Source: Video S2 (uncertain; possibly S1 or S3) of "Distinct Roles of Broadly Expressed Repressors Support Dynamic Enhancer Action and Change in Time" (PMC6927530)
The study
The authors film transcription driven by sog_Distal, an enhancer of short gastrulation, in living early Drosophila embryos, comparing the wild-type enhancer with versions whose binding sites for the broadly expressed factors Su(H) and/or Runt are mutated.

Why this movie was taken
It belongs to the set comparing reporter variants; which variant is shown here is unsure. Left: embryo in lateral or ventrolateral view, normally anterior left and dorsal up. Nup-RFP (red) marks the nuclear periphery; MCP-GFP dots (green) mark nascent MS2-yellow reporter transcripts, at most one per nucleus. Right: number of dots (x) against relative dorsal-ventral position (y, 0-1); black trace, raw counts; solid red, smoothed curve; dashed red, width at 30% of its maximum. The point colours are not explained. Printed labels give the nuclear cycle, NC11 to NC14b; no clock or scale bar. Scans were about 65-75 s apart, but the movie may not show every scan.

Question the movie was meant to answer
In how many nuclei, and where along the dorsal-ventral axis, is the reporter active at each nuclear cycle?

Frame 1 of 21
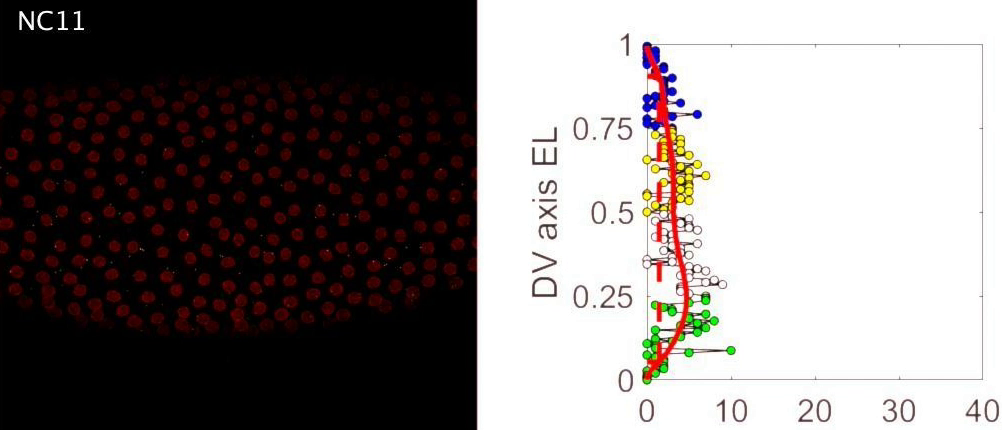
The embryo is a syncytial blastoderm, with nuclei dividing in near synchrony in a shared cytoplasm, and each decides whether to fire the reporter by reading transcription factors around it. From other work, Dorsal protein enters nuclei most strongly ventrally. Together with the pioneer factor Zelda, it activates sog in the future neurogenic ectoderm, while Snail later represses it in the ventral mesoderm. Su(H) and Runt are present broadly, so mutating their sites asks whether such factors also set where and when sog_Distal works. MCP-GFP binds the MS2 loops of nascent RNA, making each dot an active transcription site.

Here the nuclei are in NC11 interphase: Nup-RFP outlines round, intact envelopes, well spaced because several divisions are still to come. Transcription is sparse and weakly patterned. Faint dots are scattered over much of the flank, and the smoothed count reaches only about 5, near 0.25 on the DV axis, tailing almost to the dorsal edge. That slight ventrolateral bias fits early Dorsal input. The 30% width is broad, roughly 0.05-0.9, but so low a maximum makes it sensitive to a few dots, and some faint ones, apparently outside nuclei, may be MCP-GFP background. One frame cannot tell which variant this is.

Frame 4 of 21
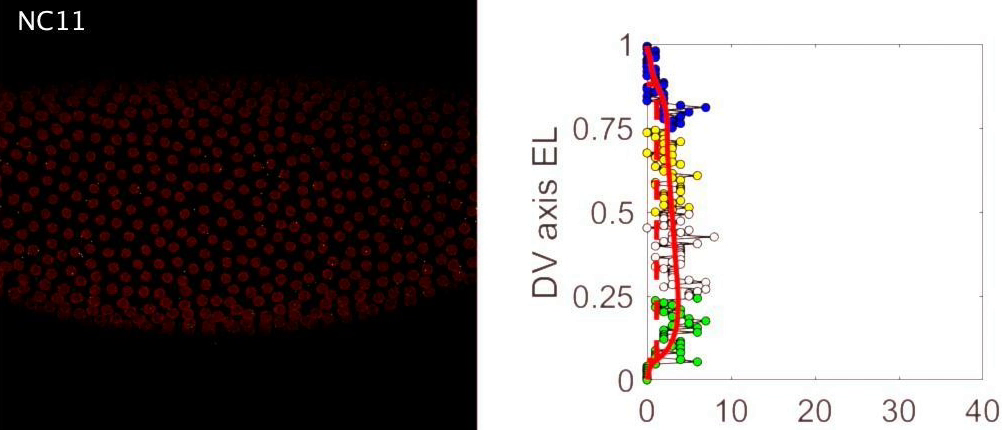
The embryo has passed through a synchronous mitosis and is now at the start of NC12, although the label still reads NC11. Before dividing, NC11 nuclei briefly strengthened their reporter response: the brightest MCP-GFP dots roughly tripled (about 13 to 40), many of them inside the nuclei, while the smoothed maximum stayed near 4.5, around 0.3 on the DV axis. More polymerases per locus, rather than many newly active loci, would fit, and the position modestly supports Dorsal input.

Nup-RFP then shrank to small, often elongated bodies, as expected when fly nuclear envelopes partly break down around spindles, and returned as nearly twice as many smaller nuclei. At both the ventral and dorsal margins, daughters had already separated while mid-flank nuclei were still on spindles.

Division removed nearly all the brightest dots, as expected when chromosomes condense and shed polymerase. Total counts fell only to about 3.5, and the faint dots left lie over nuclear bodies little more often than chance, so many are probably MCP-GFP background. The new nuclei have probably had too little time to resume strong transcription.

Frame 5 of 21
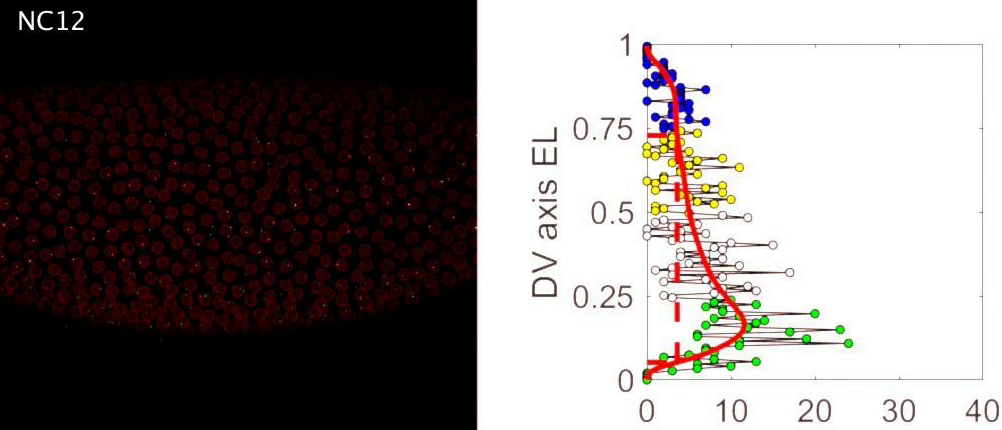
The daughter nuclei have settled into NC12 interphase and many have begun transcribing the reporter, with the strongest response toward the ventral side. Their Nup-RFP rims are now larger and rounder, consistent with rebuilt envelopes importing proteins and swelling. The smoothed count has roughly tripled, from just under 4 to about 11-12, peaking near 0.17 on the DV axis, with individual positions reaching about 24.

In earlier work, nuclear Dorsal drops at mitosis and builds up again in ventral nuclei through interphase (PMC4400154), so activating levels are probably reached first there, with Zelda's help. Ventral-margin nuclei also left mitosis before mid-flank ones, which gave them a head start. Dorsal-margin nuclei had a similar head start yet stay nearly silent, so timing alone does not explain the pattern. Crowding at the curved ventral edge may inflate counts, but the same geometry gave almost no peak one frame earlier, so the rise is real activation.

Dorsally, counts stay near the mitotic level of 3-4, probably largely background, so the 30% width of about 0.05-0.73 likely overstates the active domain.

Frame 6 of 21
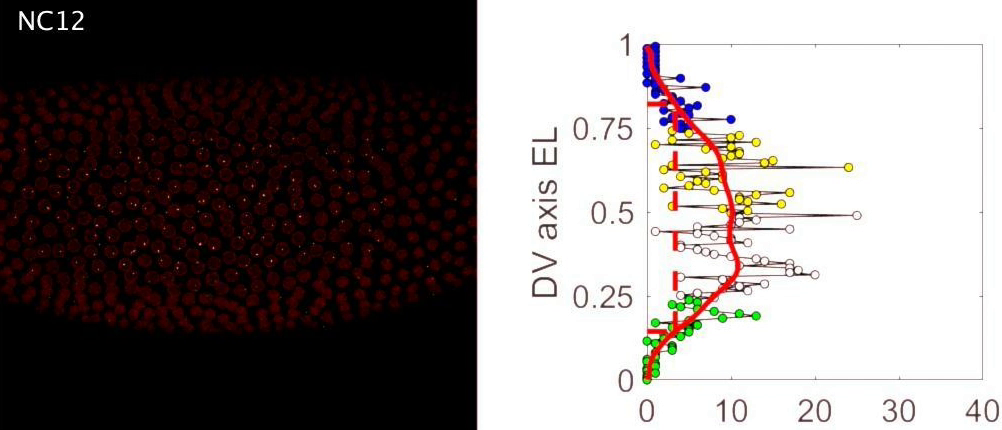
Lateral nuclei have now joined the response: across the middle of the flank more loci are firing, and many MCP-GFP dots are brighter, as expected when more polymerases occupy each reporter. Around mid-DV the smoothed count roughly doubles, from about 5 to 10, in nuclei whose rims are clear in both frames, so this is probably real recruitment. Dorsal and Zelda had probably acted for longer by then, letting nuclei with less Dorsal catch up.

The former ventral peak near 0.17 falls to about 4-5, and the plateau now runs from about 0.3 to 0.65. I would not call this repression by Snail. Along the ventral margin and toward both ends, Nup-RFP now fills the nuclei instead of outlining them, and those nuclei have few dots, while the still-firing centre keeps open rims. That is the look of nuclei beginning mitosis, and the margins also ran ahead in the previous division. Dots thin out dorsally too. A focus change alone fits less well, though curvature could contribute. The present 0.14-0.82 width therefore probably reflects uneven mitotic entry as much as enhancer patterning.

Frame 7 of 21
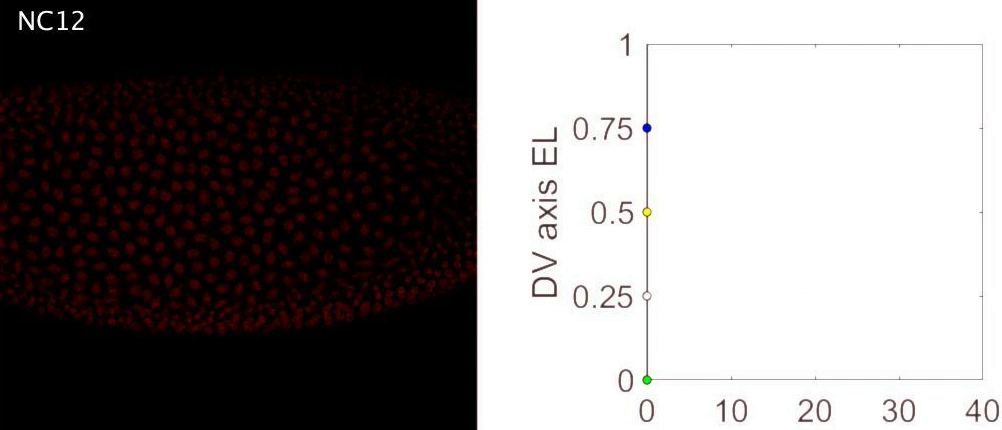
The embryo has entered the mitosis that ends NC12. Nup-RFP has collapsed from open rims into small, filled, often elongated bodies, as expected when nuclear pores disassemble and the remaining envelope surrounds the spindle. Toward the dorsal and ventral margins and one end, the bodies are smaller and more crowded, and some at the ventral margin are already small rings, so division is further along there, although curvature also crowds them. Mid-flank nuclei are still in earlier mitosis.

As chromosomes condense, polymerases and nascent RNAs are probably released, resetting every locus whatever its Dorsal input. This frame cannot measure how completely that happens. The plot has no curve, only four evenly spaced points at zero, which look like placeholders, and not one MCP-GFP dot is visible, not even the faint scattered ones that persisted through the previous division. In companion movies the same blank plot, equally without dots, also occurs in interphase between scans full of dots. So the dot signal was probably not registered in this scan, and the total silence should not be read as biology or as evidence against a background of 3-4 counts.

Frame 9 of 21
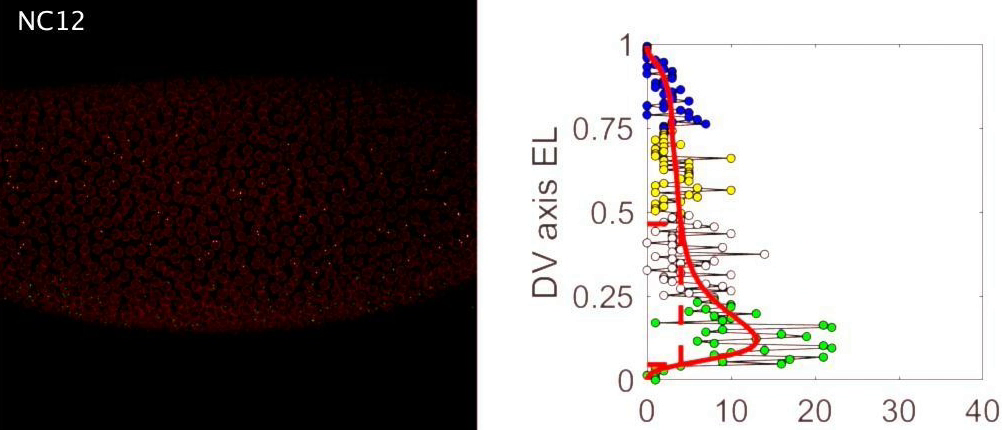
The embryo has finished dividing and its daughter nuclei, now in early NC13 despite the NC12 label, have restarted the reporter ventrally first. Nup-RFP returned as small, closely packed round bodies, then opened into larger rims as the envelopes re-formed and the nuclei swelled. While the nuclei were small, counts were flat at about 3 along the DV axis. One sampled frame later they reached about 13 near 0.12, while the dorsal half barely changed.

This repeats the NC12 order. Ventral nuclei were further through division in the preceding mitosis, so they have had longer to restart, and part of the order is probably timing. The dorsal margin also divided early, however, and is not firing, so input matters too: Dorsal probably rebuilds to the activation threshold soonest ventrally. Snail repression is not evident here.

The 30% width shrinks to about 0.04-0.46, but only because the taller peak lifts the cutoff to the baseline; dorsal loci did not switch off. That flat baseline, much like the one in the first mitosis, probably contains MCP-GFP background.

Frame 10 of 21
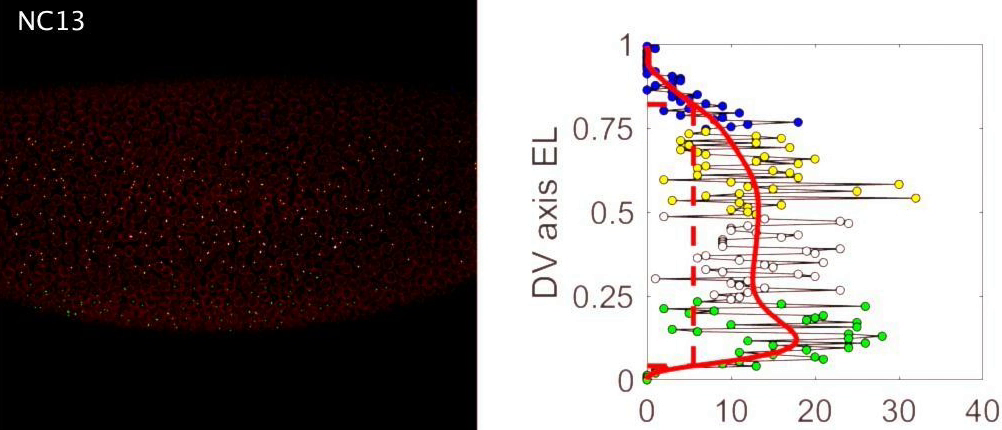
Lateral nuclei have joined the ventral ones, turning the ventral-first response of early NC13 into activity across most of the flank. The smoothed count at mid-DV roughly triples, from about 4 to 13, and many more bright MCP-GFP dots appear there. Lateral nuclei left mitosis later and probably receive less Dorsal, so their loci may cross threshold later as Dorsal accumulates, with Zelda's help. A slower multistep promoter restart is an alternative.

Ventral nuclei keep firing: their peak near 0.12 rises from about 13 to 18, so Snail repression is still not evident. Endogenous sog is likewise active in both ventral and lateral nuclei in NC13 (PMC11993255). In NC12 the ventral counts fell as lateral ones rose; their persistence here fits that earlier loss being mitotic entry.

The 30% width expands to about 0.04-0.82, this time through real lateral recruitment. Above about 0.9, counts fall to near zero, so any MCP-GFP background is not constant. Such breadth alone cannot identify the variant.

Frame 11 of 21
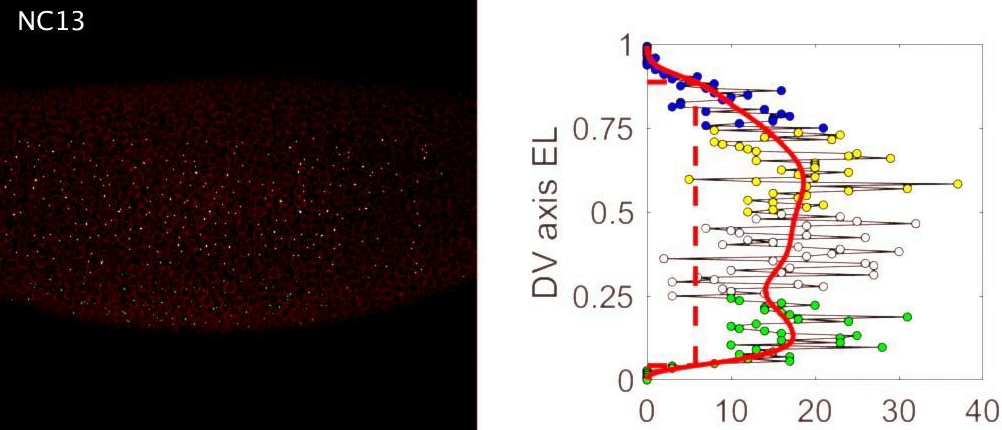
Recruitment keeps spreading dorsally through NC13 while the ventral response levels off. Smoothed counts at 0.75 on the DV axis rise from about 9-10 to 14, and mid-flank counts from about 13 to 17-18, but the ventral peak near 0.13 stays at 17-18. The highest count now lies near 0.58. Nup-RFP rims are open and distinct, so nuclei remain in interphase and this is not division doubling the loci.

Dorsolateral nuclei with little Dorsal probably need longer to accumulate it, or to complete slow promoter steps with Zelda's help. Ventral nuclei may already have most responsive loci active. A slight ventral dip is within scatter, so Snail repression remains unsupported.

The 30% width extends from about 0.82 to 0.89 with an almost unchanged cutoff, supporting real dorsal expansion, though clearer focus could help detection. The persistent shallow trough near 0.27 suggests that crowding at the curved ventral edge partly inflates the ventral peak.

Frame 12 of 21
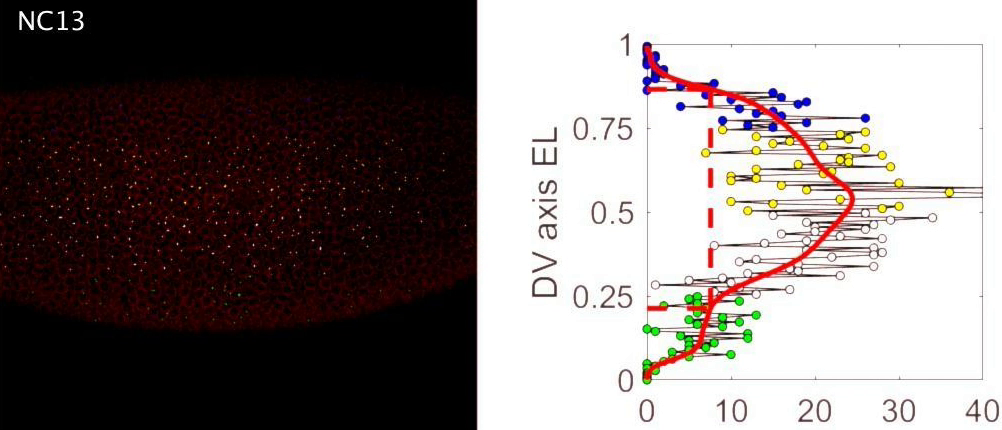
Late in NC13, the ventral nuclei are losing reporter activity while lateral nuclei reach their strongest response yet. The smoothed count near 0.13 on the DV axis falls from about 17 to 7, and bright MCP-GFP dots become sparse along the ventral flank. Around 0.54 it rises from about 18 to 24, and at 0.75 from about 14 to 17.

Unlike late NC12, the loss is one-sided: the dorsal limit barely moves (about 0.89 to 0.87, with a higher cutoff), and most ventral nuclei still show open, dark-centred Nup-RFP rims rather than the filled bodies seen then. A general focus change or envelope-stage mitotic entry therefore fits less well. Snail repression in the presumptive mesoderm is a reasonable candidate, although endogenous sog is reported to be active across ventral and lateral nuclei in NC13 (PMC11993255). Chromosome condensation could also silence loci before the rims change, and local loss of detection at the curved edge could look the same.

The width, now about 0.21-0.87, narrows through real ventral dot loss plus a taller peak. Lateral nuclei probably still gain from accumulated Dorsal and Zelda.

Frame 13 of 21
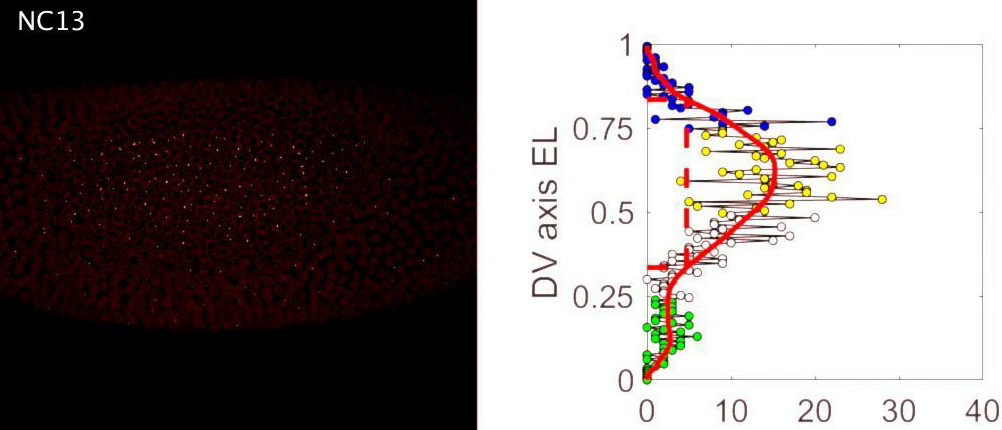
The embryo is entering the mitosis that ends NC13, and the reporter is shutting off from the margins inward. Toward both ends and along the ventral flank, Nup-RFP has changed from open rims to filled, often elongated bodies, as expected when envelopes partly disassemble around spindles. MCP-GFP dots have become sparse there, while a central and dorsolateral patch still fires, probably because its nuclei are slightly behind in the cycle. Condensing chromosomes probably release polymerase and nascent RNA, whatever Dorsal input each locus receives.

The smoothed maximum falls from about 24 near 0.54 to 15 near 0.62, and the ventral count from about 7 to 2-3. The 30% width, now about 0.33-0.83, therefore probably narrows through mitotic timing rather than repatterning.

The loss at both ends, outside any mesoderm-specific pattern, weakens my Snail reading of frame 12. Ventral nuclei enter mitosis early, so their loci may have been silenced just before their envelopes changed. Because the ventral loss began while those rims were still open, Snail could still contribute.

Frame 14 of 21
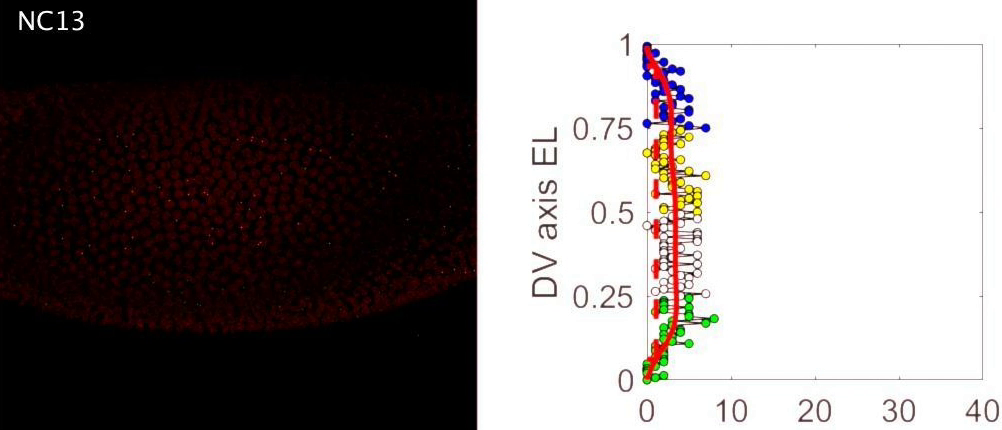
Mitosis has now swept through the centre of the embryo, silencing the central and dorsolateral patch that was still firing. Mid-flank Nup-RFP has condensed into separate, filled oval bodies without open rims, consistent with partly disassembled envelopes around spindles. Along the ventral margin and toward one end the bodies are smaller and denser, probably because division there is further along, although curvature also crowds them.

The smoothed count near 0.62 on the DV axis falls from about 15 to 3, while ventral counts, already 2-3, barely change. All positions thus converge on a similar level despite different Dorsal input, as expected if chromosome condensation ejects polymerase everywhere. This supports mitotic timing for the frame 13 pattern, but cannot exclude an earlier Snail contribution.

The remaining scattered MCP-GFP dots match the low counts of earlier divisions, so many are probably background, with perhaps a few unreleased transcripts. The near-full-axis width, about 0.06-0.94, measures that floor rather than a broader expression domain.

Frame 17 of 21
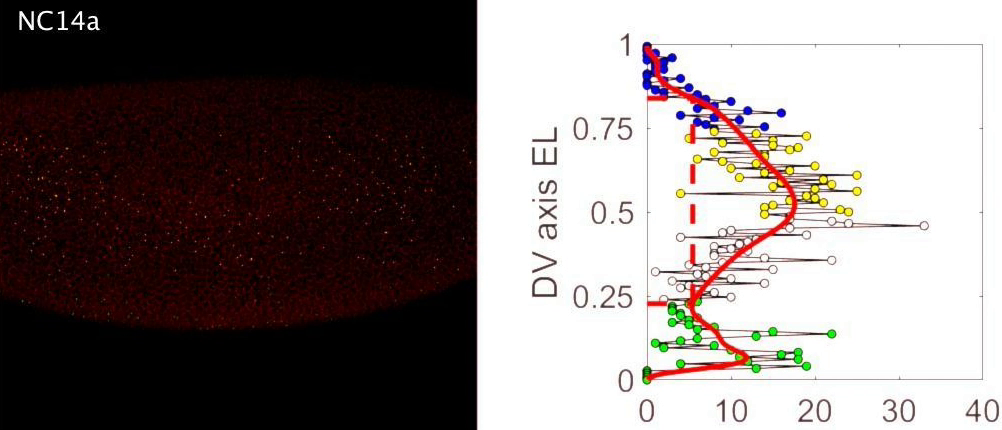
The embryo has completed its last synchronous division, and its NC14 nuclei are restarting the reporter, with lateral nuclei soon overtaking ventral ones. Nup-RFP returns as many small, densely packed nuclei. Counts first sit near 4 everywhere, then rise at the ventral edge to about 8 near 0.1 on the DV axis, repeating the ventral-first order, though weakly. One sampled frame later lateral counts jump from about 5 to 17-18 near 0.53. MCP-GFP dots are densest toward both ends and sparse in the upper centre, probably because central nuclei, last to divide, lag.

Between these domains, counts near 0.23 stay at 5-6: this ventrolateral zone fails to rise rather than losing active loci. Early Snail repression could hold it down, but the ventral edge still climbs to about 12, unexpected if Snail were already silencing all presumptive mesoderm. Crowding or background at the curved edge may inflate that peak. The 0.23-0.84 width excludes it, so it does not measure a completed ventral boundary.

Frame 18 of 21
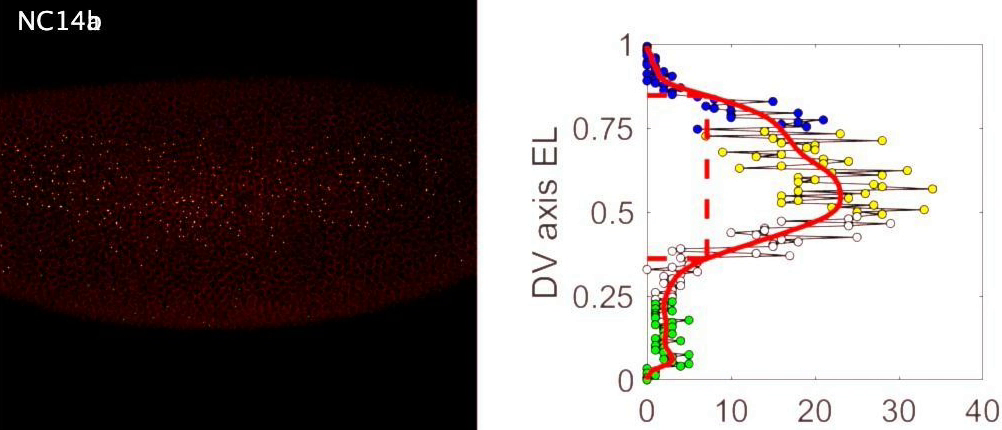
Ventral nuclei have now switched the reporter off while lateral nuclei strengthen, turning the broad early NC14 response into a lateral band with a steep ventral border. The count near 0.07 on the DV axis falls from about 12 to 3, and the zone near 0.23 drops to about 2. Around 0.55 it rises from about 18 to 23, as MCP-GFP dots fill in across the once-sparse centre, supporting the idea that central nuclei only lagged.

No mitosis explains this loss: nuclei stay in interphase and ventral dots vanish along the flank's whole visible length. Snail repression in the presumptive mesoderm is therefore the best explanation so far. Snail is known to repress sog directly there, and endogenous sog likewise restarts in ventral nuclei in early NC14 before being repressed (PMC11993255). It probably stops further polymerases leaving the promoter despite high Dorsal, while those already elongating run off. Snail itself is not imaged, and reduced detection at the curved edge could contribute.

The dorsal limit barely moves (about 0.84 to 0.85), so the width of about 0.36-0.85 narrows from the ventral side, mostly through real dot loss. Because the ventral peak disappeared with the geometry unchanged, frame 17's peak was probably mostly transcription rather than crowding or background.

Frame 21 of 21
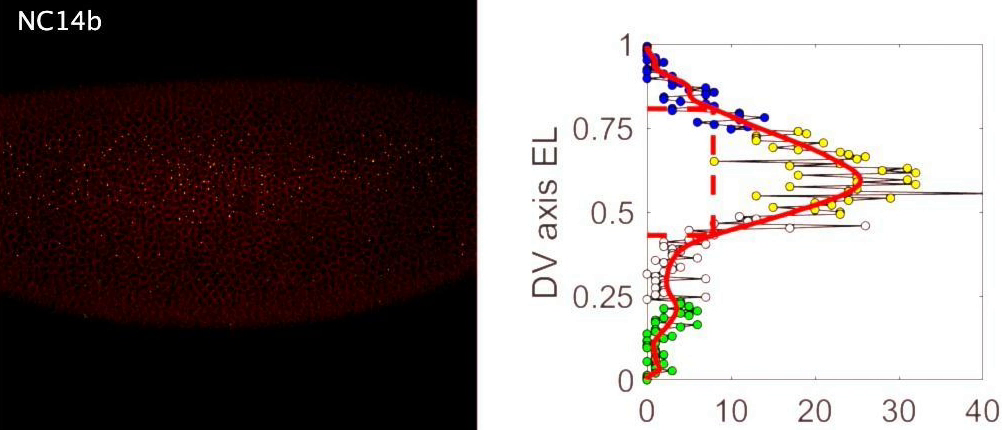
The embryo is refining its NC14 reporter response into a narrower lateral band, with nuclei at both edges dropping out while the core keeps firing. The smoothed maximum only fluctuates between about 22 and 26, but the ventral limit moves stepwise from about 0.36 to 0.43 and the dorsal limit, less steadily, from about 0.85 to 0.81. Counts near 0.4 on the DV axis fall from about 12 to 5, and near 0.75 from about 16 to 13, and visible dots drop by roughly a quarter, so the narrowing is real dot loss. Opposite border movements also argue against embryo rotation.

Ventral nuclei stay nearly silent without mitosis, strengthening the case for Snail, whose continued accumulation could push the ventral border outward. Snail should not act at the dorsal border. There, low Dorsal input may no longer overcome a broad repressor, possibly Runt or Su(H) if their sites are intact, or activator support may be waning. The remaining MCP-GFP dots become fainter only in the last frame, by about a fifth, while Nup-RFP brightness holds; fewer engaged polymerases, bleaching of MCP-GFP or a focus shift could each do this. This single movie cannot identify the variant.

